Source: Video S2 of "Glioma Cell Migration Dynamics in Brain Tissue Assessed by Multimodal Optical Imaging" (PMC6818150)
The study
The authors plate human U251 glioblastoma cells onto 300 µm coronal slices of adult mouse brain, film them for up to 16 h, and compare their movement with the layout of blood vessels and white matter tracts.

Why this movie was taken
It is an example of cells in a region with white matter tracts. Left panel: U251 cells expressing GFP-actin (green, confocal maximum projection) over white matter (blue). The blue is retardance, a label-free measure of birefringence from polarization-sensitive optical coherence tomography; it was recorded once, before the cells were added, so it is a fixed background registered to the movie. Vessels are not shown. Right panel: the computed tract orientation map of the same field; hue codes tract angle and brightness codes retardance. The white asterisk and line appear to be a tracked cell's current position and its path so far. Frames are 15 min apart; the printed clock runs from 0 to 195 min. Scale bars 100 µm.

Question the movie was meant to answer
How do the cells move and change shape over time, and how does the tracked path relate to the local tract orientation?

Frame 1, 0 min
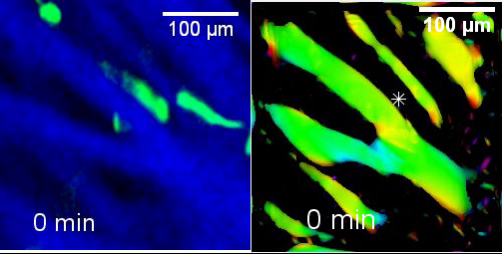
Glioblastoma cells spread through brain by crawling along existing structures, and white matter, made of bundled and largely myelinated axons, is one of their known routes (PMC10776844). In other work, glioma cells typically extend a leading process, grip the substrate through adhesions, and use actomyosin contraction at the rear to bring the cell body forward (PMC5293275). Here, GFP-actin outlines the human U251 cells and marks where actin is concentrated, while retardance shows the ordered axon bundles of the mouse slice. Because the tracts were mapped before the cells were added, the film can test whether cells follow them, but not whether cells remodel them.

At the start, the cells are in different states. The tracked cell is already polarized, about 85 µm long, with a broad, actin-bright end and a fainter opposite end that may be thin or lie deeper. It sits along the margin of a large tract, its long axis within a few degrees of the local fibres. Its neighbour tapers from a thick body into a slender process whose tip ends close to another cell cut by the field edge; its body lies roughly 20° off the narrow tract beneath it, so it is less well aligned. A farther cell is compact and rounded, probably weakly spread, with a faint short process leaving the field. The tracked cell's alignment suggests contact guidance, but a single frame cannot reveal direction of travel, and cells may also simply be fitting into grooves at the slice surface.

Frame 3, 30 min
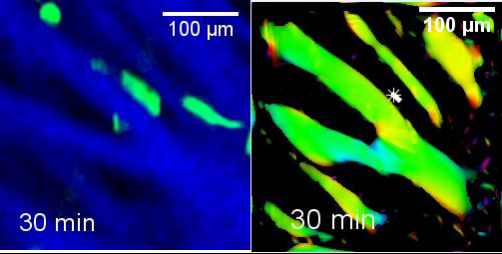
The tracked cell is now travelling along the tract axis with its formerly faint end in front, so the broad, actin-bright end is its rear. That rear advances about 14 µm, faster in the first 15 min, while the front of the visible body holds nearly still and fills with GFP-actin. The body therefore shortens, and the path marker moves about 8 µm, within about 10° of the neighbouring fibres. Rear retraction against an anchored front probably reflects actomyosin contraction and release of trailing adhesions, although the brighter front could also mean actin assembly or cytoplasm flowing forward. A dim patch ahead also shifts forward by about 10 µm; it may be the swollen tip of a thin leading process, or a separate, deeper cell.

The neighbour's blunt end retracts about 9 µm towards its slender process, whose tip barely moves, suggesting the opposite polarity. The gap between the two cells' facing ends widens from about 11 to 29 µm. Because the neighbour is only loosely aligned with its tract, its axis cannot be put down to the fibres. The compact cell's body stays put while its faint process fades.

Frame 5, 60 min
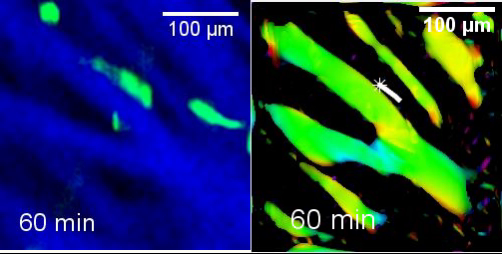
The tracked cell is pulling its rear up behind a leading process that now looks joined to the body. A faint GFP-actin bridge fills most of the gap to the dim patch ahead, making a separate, deeper cell less likely, though overlap in projection remains possible. The connection was probably too thin or too deep to register before; actin or cytoplasm may now be moving into it. A fainter wisp farther forward may be the process exploring along the tract.

The rear advances steadily, about 7 µm per 15 min, consistent with continuous contraction and adhesion release. The path marker instead moves about 5 µm, then 18 µm. It sits near the centre of the visible GFP-actin outline, so the jump comes from the newly joined front being counted as part of the cell rather than from a true burst of speed. Its path still runs along the large tract's margin, within roughly 10° of the fibres.

The neighbour's blunt end retracts another 8 µm or so without its slender tip advancing: it is shortening, its bulk shifting slightly toward the tip. The compact cell, its faint process now gone, stays put.

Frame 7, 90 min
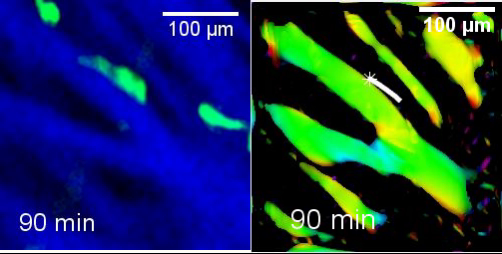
The tracked cell is loading its leading process with GFP-actin while its rear closes in more slowly. The rear advances about 5 µm per 15 min, somewhat less than before. The process dims slightly, then by 90 min is brighter and continuous with the body, its tip only slightly farther forward. Actin or cytoplasm is probably filling a process already laid down along the tract margin. The path marker again steps about 4, then 12 µm, the larger step coinciding with this filling, so it overstates body movement. Its track bends slightly, as the fibres here also do, and stays within about 10° of them.

The compact cell has re-polarized: by 75 min it has pushed a thick, actin-bright protrusion past the field edge, where its faint process stood at the start, and holds it at 90 min while its body stays put. The protrusion points away from the large tract. The neighbour's blunt end retracts another 14 µm against a nearly fixed tip, thickening its process, so its bulk moves toward that tip.

A small actin-bright cell or fragment between tracts nearly vanishes after 75 min; it may have retracted, detached or left the imaged depth.

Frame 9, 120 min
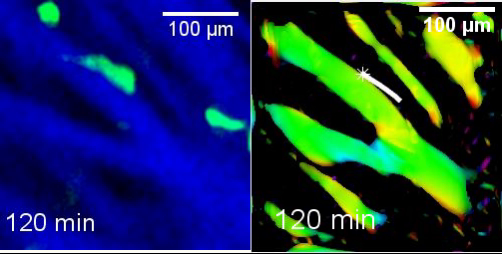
The tracked cell has shifted from mainly filling its leading process to moving as a whole, its front and rear now advancing together. The rear gains about 8 µm and then 12 µm per 15 min, faster than before. The process reaches roughly 20 µm farther as a faint tip, so total length stays near 110 µm. GFP-actin becomes more continuous as the actin-rich body moves into a process that probably already grips the tissue; contraction of the rear probably drives this.

The cell also begins to turn. The body's axis, until now within a few degrees of the fibres, swings to about 10° off, and the new process lies about 25° off, aimed across the margin into the tract. The path marker advances about 11 µm and is still within about 10° of local fibres, so the path alone hides this turn. Contact guidance is therefore loose here, and surface grooves remain possible.

The compact cell withdraws its protrusion and rounds up again without moving, so its polarization was transient, perhaps because the protrusion never gained firm adhesion. The neighbour's blunt end retracts another 9 µm towards a nearly fixed tip, and its centre shifts about 7 µm that way. Faint GFP-actin along its flanks may be thin spreading membrane or out-of-focus signal.

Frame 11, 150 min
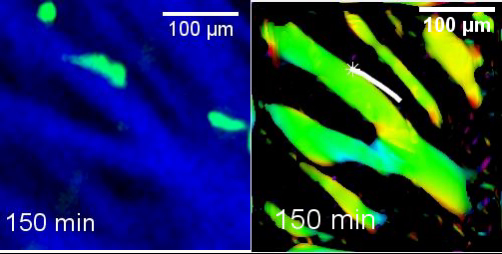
The tracked cell is again drawing its rear toward a held front, so the whole-cell advance of the last interval has given way to shortening. The rear gains about 8 µm and then 7 µm, slower than the preceding 12 µm step. A faint tip probes about 8 µm ahead at 135 min, then draws back into a small knob by 150, so the front makes no net advance and the visible length falls from about 110 to 95 µm. The GFP-actin-rich body moves into the process base, which becomes thicker and brighter, as expected if rear contraction pushes cytoplasm into an anchored front. Extension and contraction thus seem to alternate, although each phase has been seen only a few times.

The path marker advances about 10 µm, then 5 µm. Its course is flattening: it now runs about 10–15° off the local fibres, and the body's axis likewise, following the process, which slants more steeply from the margin into the tract. Guidance therefore looks loose rather than strict.

The neighbour's blunt-end retraction slows to about 6 µm in total, its tip still almost fixed, while faint signal along its flanks becomes more extensive. The compact cell stays rounded, shifting only a few micrometres.

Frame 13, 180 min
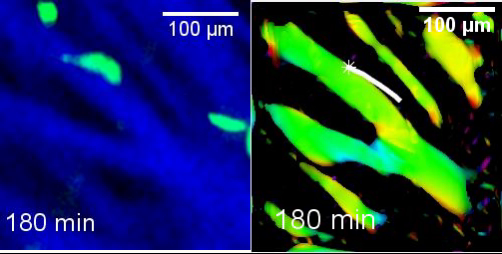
The tracked cell's advance is running down: its rear moves about 6 µm, then about 3 µm, and the path marker slows similarly (about 4, then 2 µm). GFP-actin gathers into a smoother, more compact body, its bright part shortening from about 75 to 60 µm as the rear packs into the front, leaving a thin stalk with a small bright tip. The process probably still grips the tissue there. A faint extension ahead of the tip at 165 min has mostly withdrawn or faded by 180, a second brief probe like the one at 135. The cell may be pausing as rear contraction weakens, or awaiting firmer adhesion ahead; actin signal alone cannot separate these.

The path stays roughly 10° off the fibres and the body's axis about 13° off, so the alignment remains loose. The neighbour's blunt end has stopped retracting and is narrowing, while its once slender process has become the broad part: its bulk has passed along the cell toward the tip. That end now meets, in projection, the cell at the field edge, which has come farther into view; contact is likely but depth is unresolved. The compact cell becomes slightly angular but hardly moves.

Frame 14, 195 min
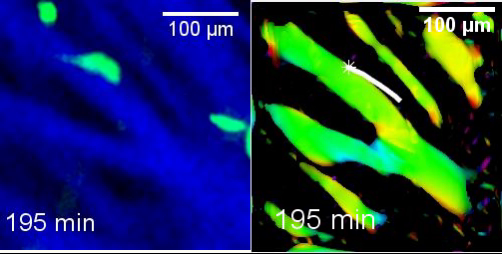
The tracked cell has stalled: its rear and path marker hold position, yet its front is still changing shape. The small bright tip of the process disperses, the body's front tapers more smoothly into the stalk, and a faint extension reaches roughly 5 µm farther along the same line. The cell is therefore probably still probing ahead while rear contraction is weak or balanced by adhesion. Similar faint probes at 135 and 165 min each withdrew within 15 min, and the film ends here, so a pause cannot be told from a lasting stop.

Over 195 min the cell has moved about 80 µm, averaging roughly 25 µm/h. Its rear advanced about as far in total, so the marker's uneven steps even out. Its curved path stays within about 15° of the fibres, which themselves turn the same way by nearly 10°; that is consistent with loose contact guidance but not proof from one cell. The body's axis turned more, ending about 15° off the fibres. The neighbour narrows further at its former blunt end and stays joined in projection to the cell at the field edge, and the compact cell barely changes: cells in the same tract region need not migrate together.

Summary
U251 glioma cells move through brain by extending a process along tissue structures, gripping there, and pulling the body after it. The tracked cell starts beside a large white matter tract with its actin-bright end at the rear. From 0 to 60 min this rear advances while the front holds or creeps forward; by 60–90 min, GFP-actin reveals and fills a leading process. Around 105–120 min front and rear advance together and the cell turns into the process, then shortens toward a held front until 150 min. It slows by 180 min and stalls at 195 min. Faint probes of about 5–13 µm appear ahead at 135, 165 and 195 min; the first two withdraw within 15 min. It has covered about 80 µm, averaging 25 µm/h. These phases fit alternating protrusion and rear contraction, though myosin and adhesions were not imaged. The neighbour pulls in its blunt end by about 50 µm, mostly before 120 min, and its bulk passes into its former slender process, shifting its centre about 35 µm toward a nearly fixed tip. The compact cell loses a faint process by 45 min, polarizes briefly at 75–90 min, then rounds up.

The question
The movie answers this partly. Movement and shape change are clear: the tracked cell's rear and path marker both advance about 80 µm (0, 60, 120 and 195 min), as its process becomes visible, fills and shortens. The marker follows the centre of the visible cell, so its jumps at 60 and 90 min partly reflect the process joining the outline. The path keeps to the tract margin, about 10° off the fibres at first and 10–15° off at 135–150 min; much of its bend matches the fibres' own turn of nearly 10°. The body, at first within a few degrees of the fibres, ends about 15° off, and the process from 105 min lies about 20–25° off. That supports loose alignment, but only one path is drawn. The movie cannot show that fibres steer the cell: surface grooves or unseen vessels could do so, and the retardance map does not establish that cell and fibres share a depth.

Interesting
1. The tracked cell and neighbour begin about 11 µm apart, and their facing ends withdraw in opposite directions, to nearly 130 µm apart. This could be contact repulsion. Confidence is low: no contact is seen. Filming collisions, or ablating one cell, would test it.

2. The neighbour loses roughly half its length while its bulk moves toward a nearly fixed tip. A cell at the field edge lies near that tip from the start and meets it in projection by 165–195 min; it might anchor or block it. The shortening is clear; its cause is a guess, and some of the cell may be passing beyond the field or depth imaged. A wider field, membrane and adhesion labels, and severing the tip would help.

3. The tracked cell slows after its body has moved onto the tract margin. Retardance beneath its body rises until about 150 min, then levels off. Dense fibres might resist it, but the cell moved fastest while that rise was under way, so a normal pause is at least as likely. Confidence is low, from one cell and a short film. Comparing speed with retardance across many cells in three dimensions, with myosin imaging or inhibition, could separate tissue resistance from a contractile cycle.

